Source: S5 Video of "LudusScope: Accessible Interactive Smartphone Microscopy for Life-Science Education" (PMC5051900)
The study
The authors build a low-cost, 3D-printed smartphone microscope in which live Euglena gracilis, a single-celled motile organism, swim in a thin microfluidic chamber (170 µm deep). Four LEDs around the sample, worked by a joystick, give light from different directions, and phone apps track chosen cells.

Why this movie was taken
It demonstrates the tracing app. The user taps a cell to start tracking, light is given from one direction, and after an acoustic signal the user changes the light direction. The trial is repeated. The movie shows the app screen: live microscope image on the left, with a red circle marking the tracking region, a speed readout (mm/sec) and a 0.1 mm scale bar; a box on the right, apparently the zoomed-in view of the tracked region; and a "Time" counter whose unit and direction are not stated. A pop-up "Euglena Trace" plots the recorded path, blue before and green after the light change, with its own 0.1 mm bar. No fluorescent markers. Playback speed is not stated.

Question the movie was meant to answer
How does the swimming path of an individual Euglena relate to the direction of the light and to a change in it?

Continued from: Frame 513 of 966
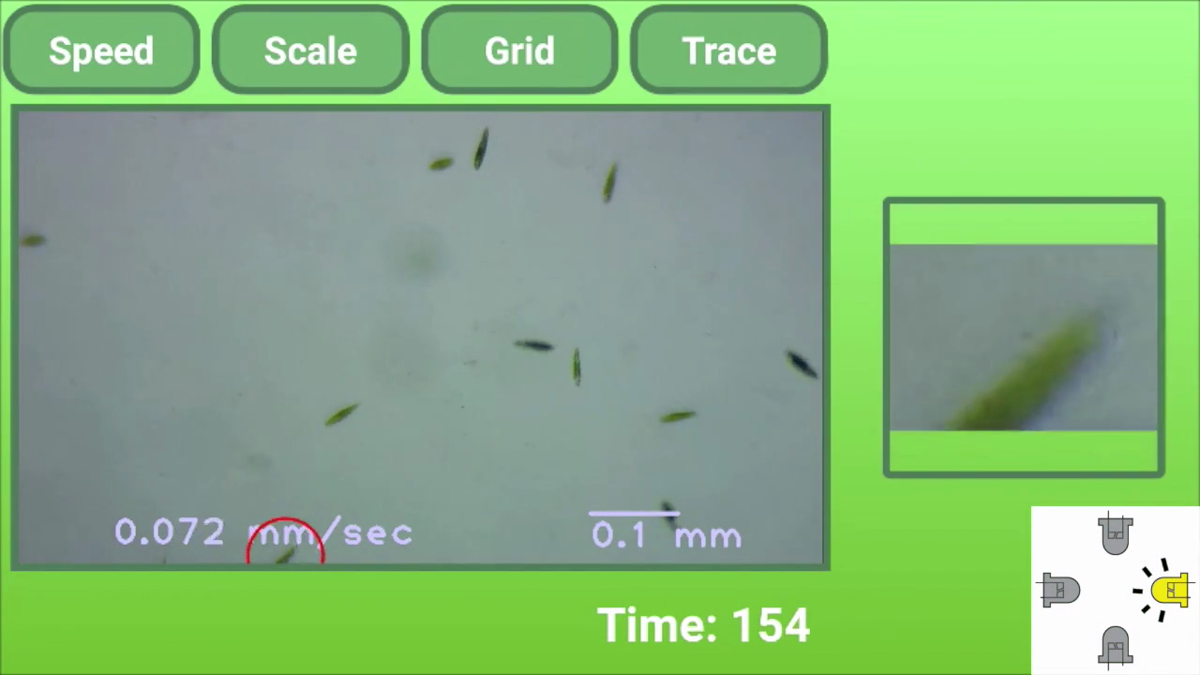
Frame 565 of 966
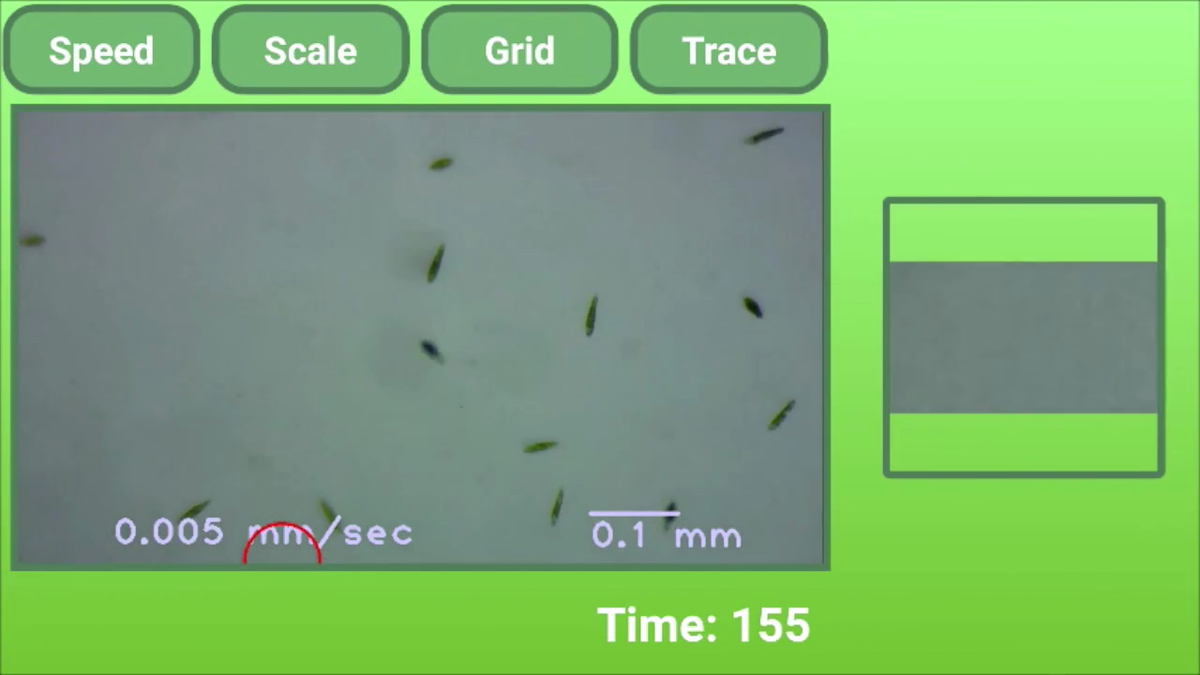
The *Euglena* under the right-hand lamp still split into cells that swim away from it and cells that do not. One lower-left swimmer and one near the middle cover 0.16–0.20 mm with clear leftward progress. Three others descend about 0.14–0.16 mm at only 8–22° left of straight down. These steep swimmers have kept this course roughly five counts after the light change, so delay alone is an unlikely explanation; their photoresponse is probably weaker or differently adapted.

Even a cell that had turned leftward can lose that course: the dark swimmer advances about 0.1 mm, then stalls, foreshortens and swings its axis steeply. The turn begins before the field dims, so it may be spontaneous or out of plane. The dark right-hand cell moves up-left, slows and foreshortens, while another enters from the bottom heading upward.

The tracked neighbour has left, so 0.005 mm/sec describes an empty circle. The dimming may mean that the lamp went off, making later turns harder to interpret.

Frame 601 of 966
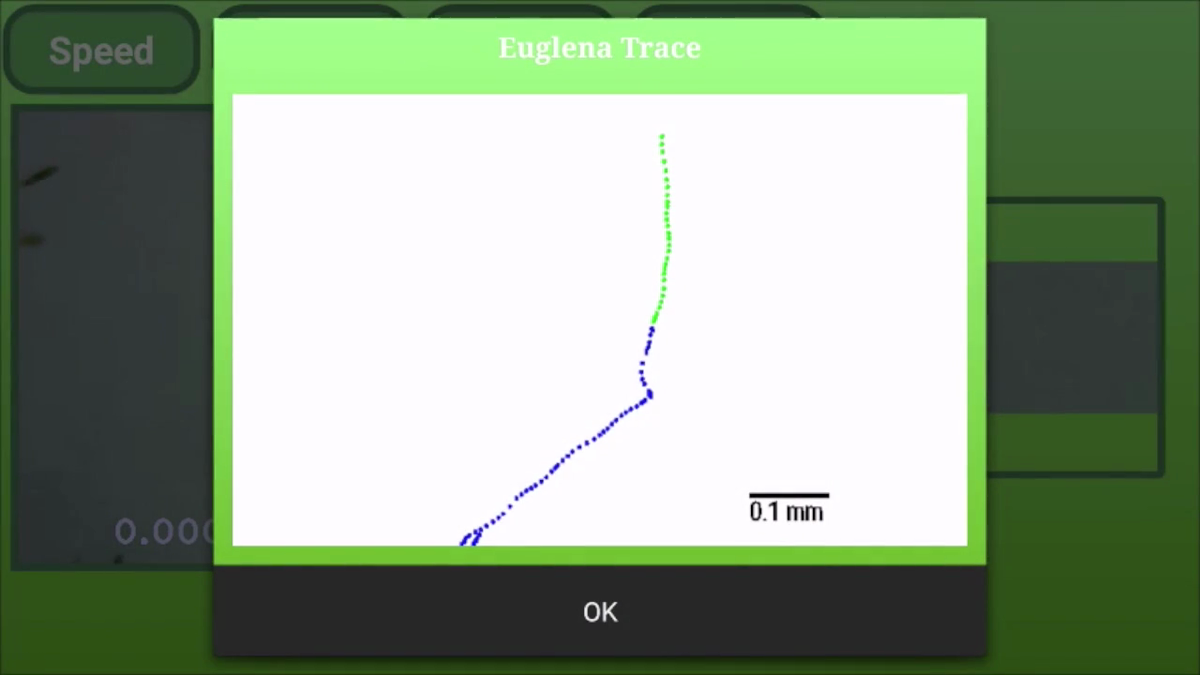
The tracked *Euglena*'s trace shows it steering by a delay and a near-stationary pivot, this time without the slow final alignment of the first trial. It draws about 0.2 mm of gently bowed, downward path before the marked light change, so its slight leftward drift there is not a response to the new lamp. It then travels about another 0.08 mm in roughly 1 s, the same distance and nearly the same time as the first cell, since both swim at about 0.1 mm/sec. That allows about one body roll for sensing light direction.

Just before the corner the path kinks toward the lamp, recording the early wrong-way swing. At the corner the points bunch up, as expected if flagellar strokes mainly rotate the cell; here the cell was nearly end-on, so movement through the depth would also hardly register. The path turns about 70° there, then runs almost straight for 0.3 mm at roughly 40° below horizontal. Partial alignment may mean weaker steering or competing cues. The forked end probably includes the neighbour.

Beside the plot, one cell leaves down-left while another enters from the left, swimming toward the right, so responses remain mixed if that lamp is still on.

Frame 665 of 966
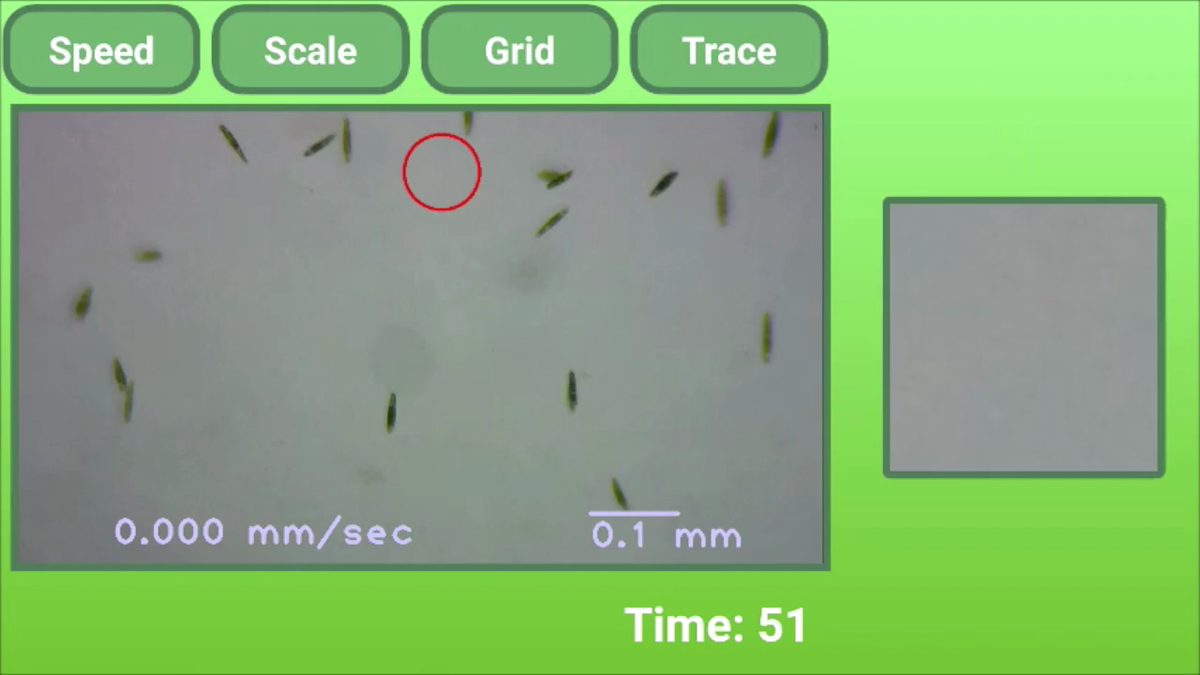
The last visible *Euglena* of the second trial do not share a course away from the right-hand lamp. One swims about 0.17 mm directly toward the lamp's side, its axis rocking from up-right to down-right while its path bends only slightly, as a helical swimmer's might. Another enters from the bottom and climbs about 0.14 mm, steadily and nearly upright. If the earlier dimming means the lamp went off, both may simply be swimming undirected; if not, they are unresponsive or differently adapted. The cell at the far left still does not move.

The current frame probably starts a separate recording, since that immobile cell and both swimmers are missing from where they should be. About 18 cells are present, and more than half lie within roughly 25° of vertical. Light from above or below could align them this way, but a still axis does not show heading, so neither attraction nor avoidance can be inferred. The empty circle gives no speed.

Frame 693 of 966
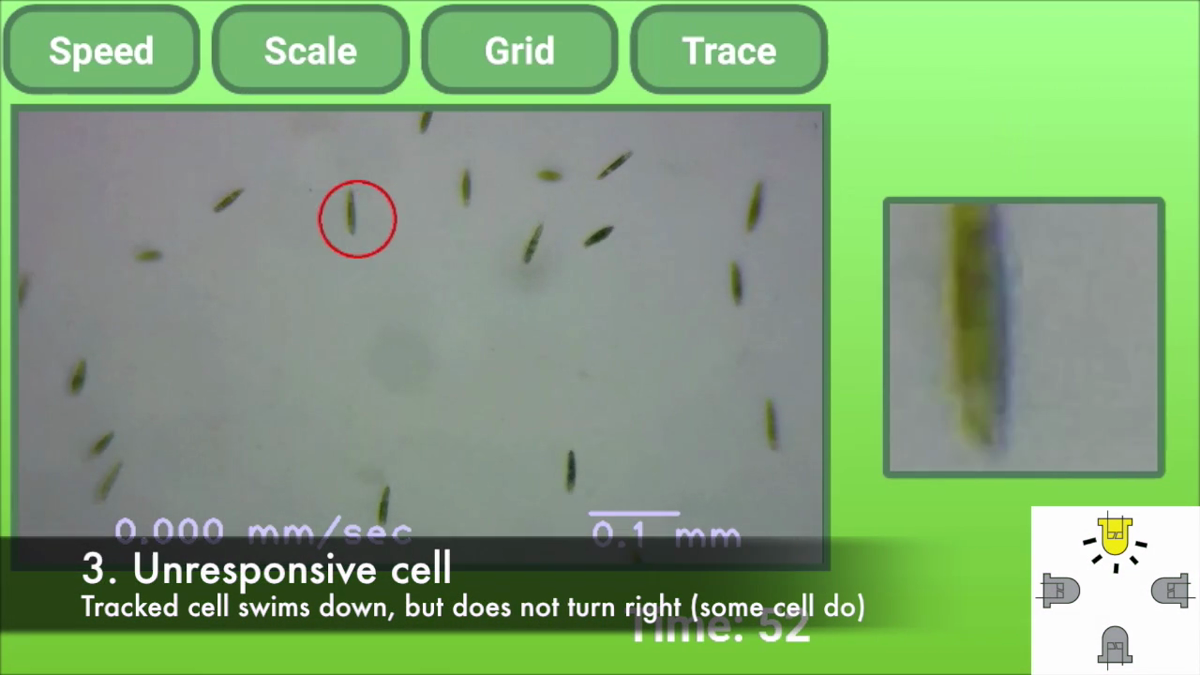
Most *Euglena* here are swimming away from the top lamp, which resolves the heading that the still frame left open. Of 16 travelling cells, 14 move down or down-left, the steep ones covering about 0.07–0.10 mm. One swims up-right and another leaves through the top, while two short, foreshortened cells stay put. This mix argues against bulk flow carrying the population. One dark swimmer leaves the stationary cell beside it and steepens from oblique to nearly parallel with the light, consistent with corrective steering.

The newly tracked cell is already aligned and descends about 0.08 mm almost straight. The displayed 0.000 mm/sec therefore reflects tracking that has just begun, not a resting cell. The caption calls it "unresponsive" because it will not turn right, but its present course fits avoidance. It may sense light yet fail to answer a later change, or it may be pointing down by chance. The downward-moving neighbours will provide a useful comparison under the same light.

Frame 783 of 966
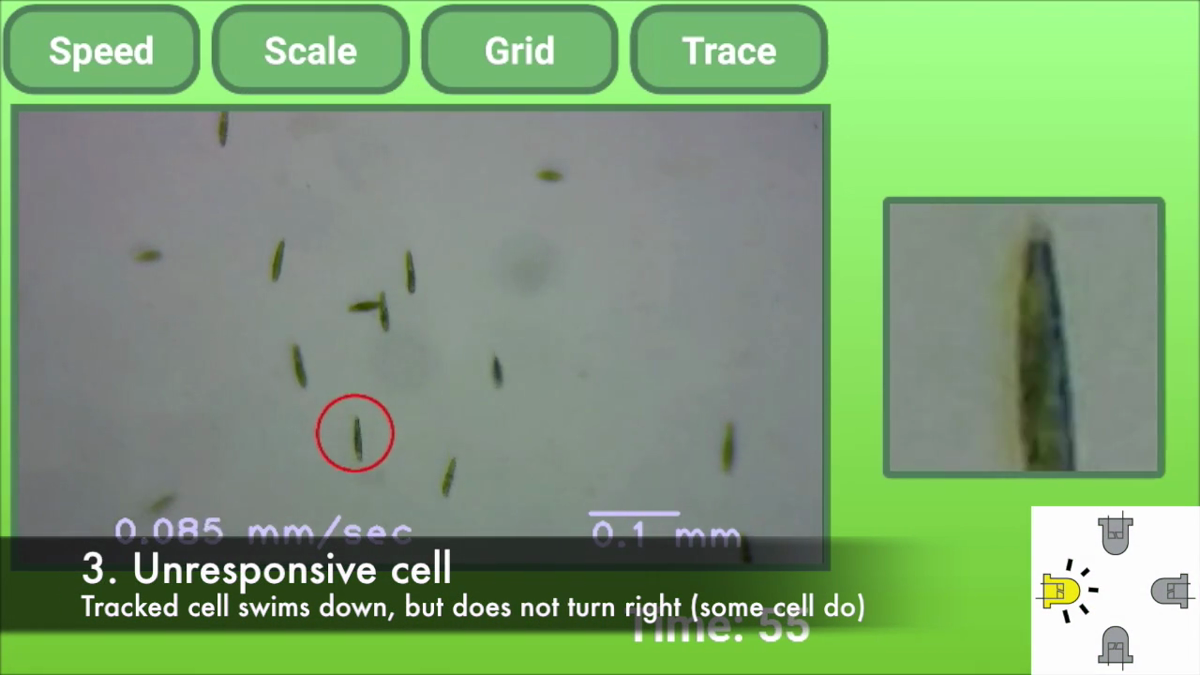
The tracked *Euglena* keeps swimming straight down, away from the former top lamp, and has not yet turned from the new left-hand light. It covers about 0.25 mm in roughly three counts, with its axis near vertical and its speed steady at 0.077–0.085 mm/sec, without the dip that accompanied the earlier turns. Light from the left now strikes it side-on, so rolling should again make its photoreceptor flicker. It has travelled about 0.12 mm since the acoustic signal began, but only about 0.05 mm, or 0.5 s, since the field dimmed slightly, which probably marks the real switch. The earlier cells turned about 0.6 s after the field changed, so "unresponsive" is not yet shown.

Most neighbours still descend, and the slight down-right tilt of one beside the tracked cell could be early steering or helical wobble. A lower-left cell behaves differently: it had been rotating almost on the spot, and it sets off rightward, away from the left lamp, just as the field dims. So quick a start could be a response or the chance end of its spinning; on-site rotation is a known reaction of this species to strong light [PMC5325543]. A dark swimmer moves nearly horizontally left, toward the new lamp, but had flattened its course before the switch, passing two descending cells. This is therefore not evidence of attraction to the new lamp. The two short cells remain stationary.

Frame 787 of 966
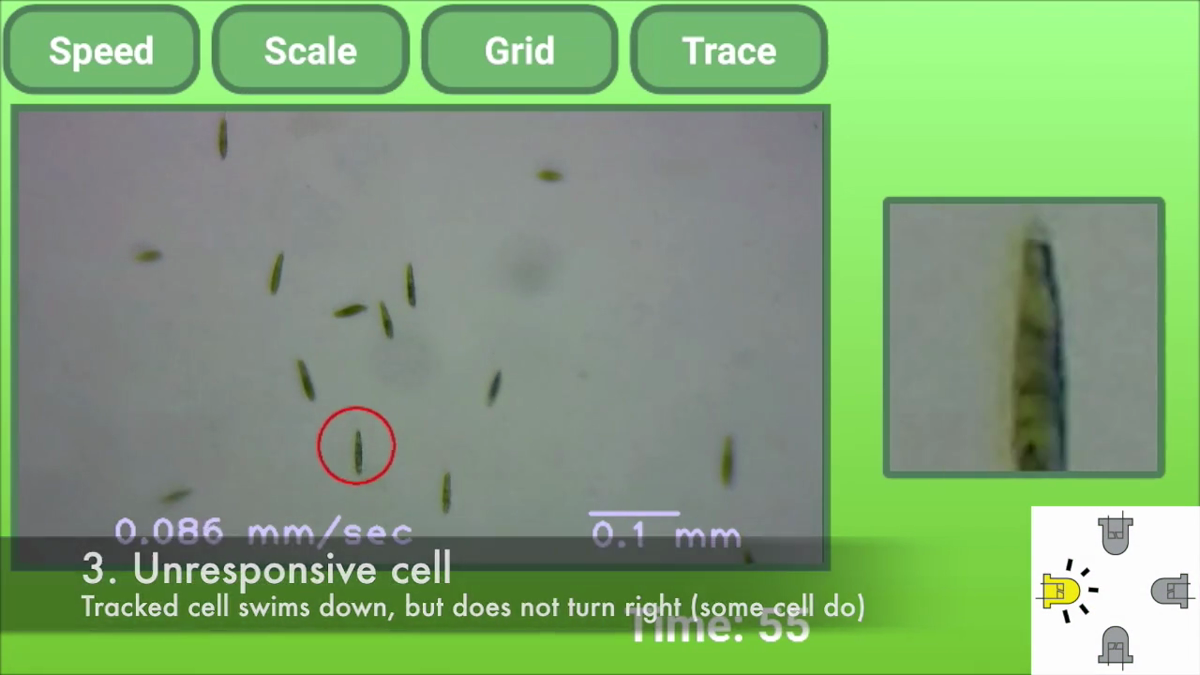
The tracked *Euglena* still holds its course and does not turn away from the left-hand lamp. It descends another 0.015 mm, about 0.2 s of swimming, with its axis near vertical and its speed steady at 0.086 mm/sec. It has now gone roughly 0.055 mm, about 0.7 s, since the field dimmed, just past the point at which both earlier cells turned. That begins to support "unresponsive", though the excess is too small to rule out a longer delay.

Its neighbours show how noisy body angle is over such a short time. A dark cell to the right swings about 20–25°, toward the lamp side, yet keeps descending, probably because rolling wobbles its axis around a helical path. Another goes from down-left to nearly vertical, which could equally be wobble. Better evidence of avoidance comes from the cell just above and left of the tracked one, whose down-right tilt grows while it also travels right. The lower-left cell that had been rotating in place continues up-right, away from the lamp. The dark swimmer still heads left.

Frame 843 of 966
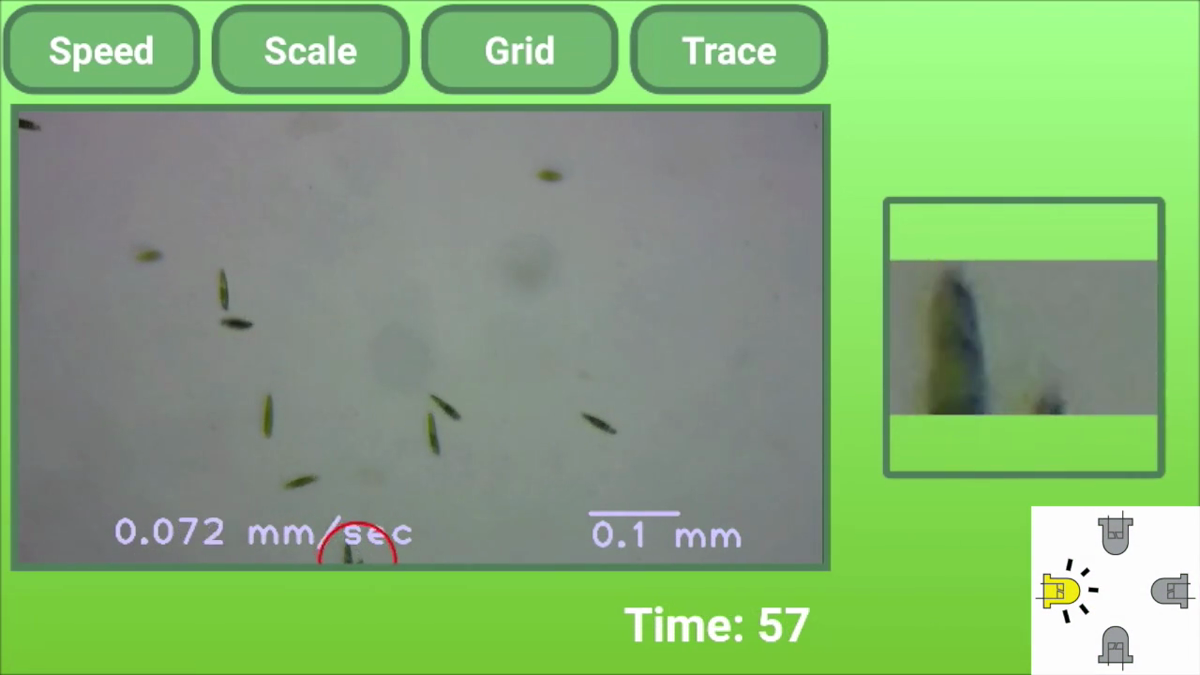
The tracked *Euglena* does not answer the left-hand lamp while in view, so "unresponsive" now fits. It reaches the bottom still heading straight down, about 0.18 mm and more than 2 s after the field dimmed, roughly four times the distance at which the earlier cells turned. Its axis rocks to and fro, fitting rolling, so it is probably still presenting its photoreceptor periodically to side light without a steering response, perhaps through adaptation or lower sensitivity. The final fall to 0.072 mm/sec accompanies clipping at the edge as its follower enters the circle.

A right-hand neighbour shows that the stimulus can work: about 1 s after the field dimmed it swings from down-left to rightward in under a count, then travels about 0.12 mm away from the lamp. Its earlier lampward swing, which I called wobble, may therefore have been the turn's start, like the wrong-way swings of the two tracked cells that turned. One of two crossing cells also veers down-right, but three others descend straight. The dark swimmer meets a descending cell, briefly turns end-on, yet continues toward the lamp.

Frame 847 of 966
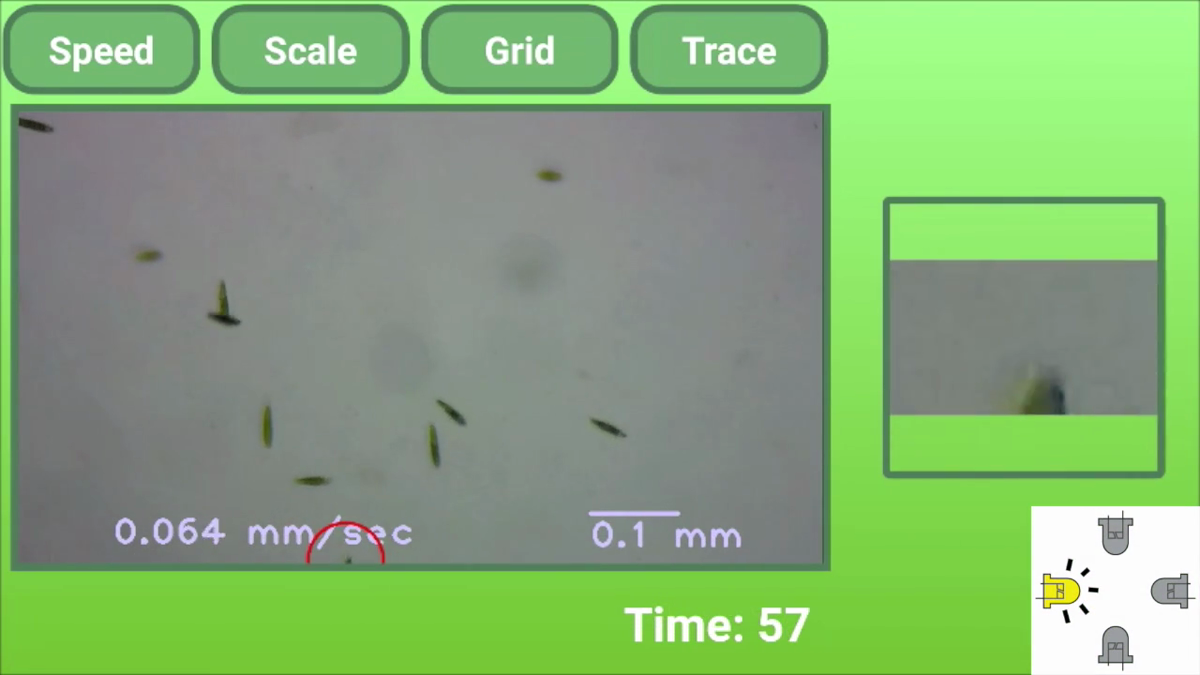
The tracked *Euglena* has now left without turning from the left-hand lamp, so nothing further can be learned about its response. The circle jumps to its follower, which also leaves through the bottom, its visible rear end steep. The fall from 0.072 to 0.064 mm/sec therefore mixes two clipped cells and is not slowing.

Under the same lamp, three swimmers now make clear progress away from it: the right-hand neighbour, a newcomer from the left edge, and the lower-left cell, whose axis settles from up-right to nearly horizontal as it advances about 13 µm. That settling fits corrective steering, though helical wobble could do as much over roughly 0.15 s.

Two other cells still descend about 12 µm almost straight, and the dark swimmer moves about 13 µm toward the lamp, passing across the front of a descending cell without deflecting. Such different headings in one chamber argue against bulk flow and point to cell-to-cell differences in photoresponse, perhaps in adaptation state.

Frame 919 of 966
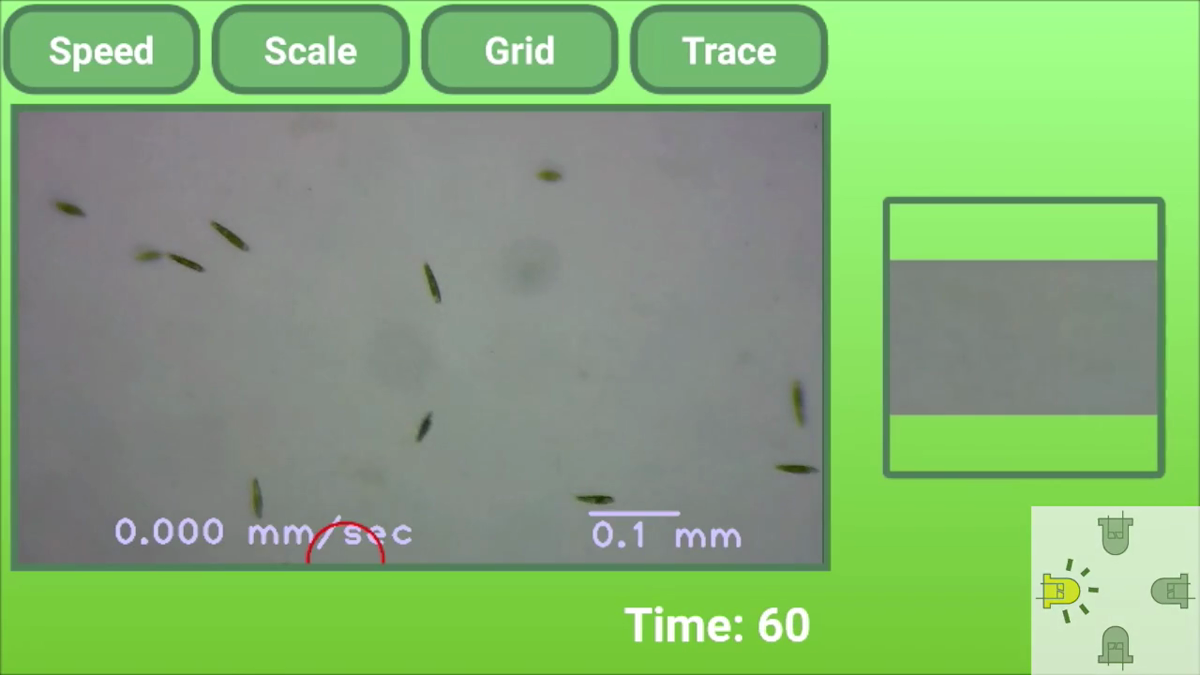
The *Euglena* still in view now show the left-hand lamp's effect better than the tracked cell did, yet only in part of the population. Four swimmers move away from the lamp, two of them newcomers, each covering about 0.17–0.25 mm in roughly three counts. One had been heading obliquely down-right; its axis flattens late to nearly horizontal, consistent with continuing corrective steering. Two others descend only about 10–15° right of straight down, and one climbs from the bottom right, so responses remain mixed.

The lower-left cell moves about 0.1 mm away, then stalls, swings steep and turns end-on before tilting again, with the lamp unchanged. A spontaneous reorientation through the chamber's depth seems likely.

The dark swimmer climbs up-left toward the lamp. Its axis tilts soon after its crossing, so "without deflecting" was premature, although contact remains unproven. It later crosses a rightward swimmer, and both continue, arguing against bulk flow. The speed falling to zero describes an empty circle.

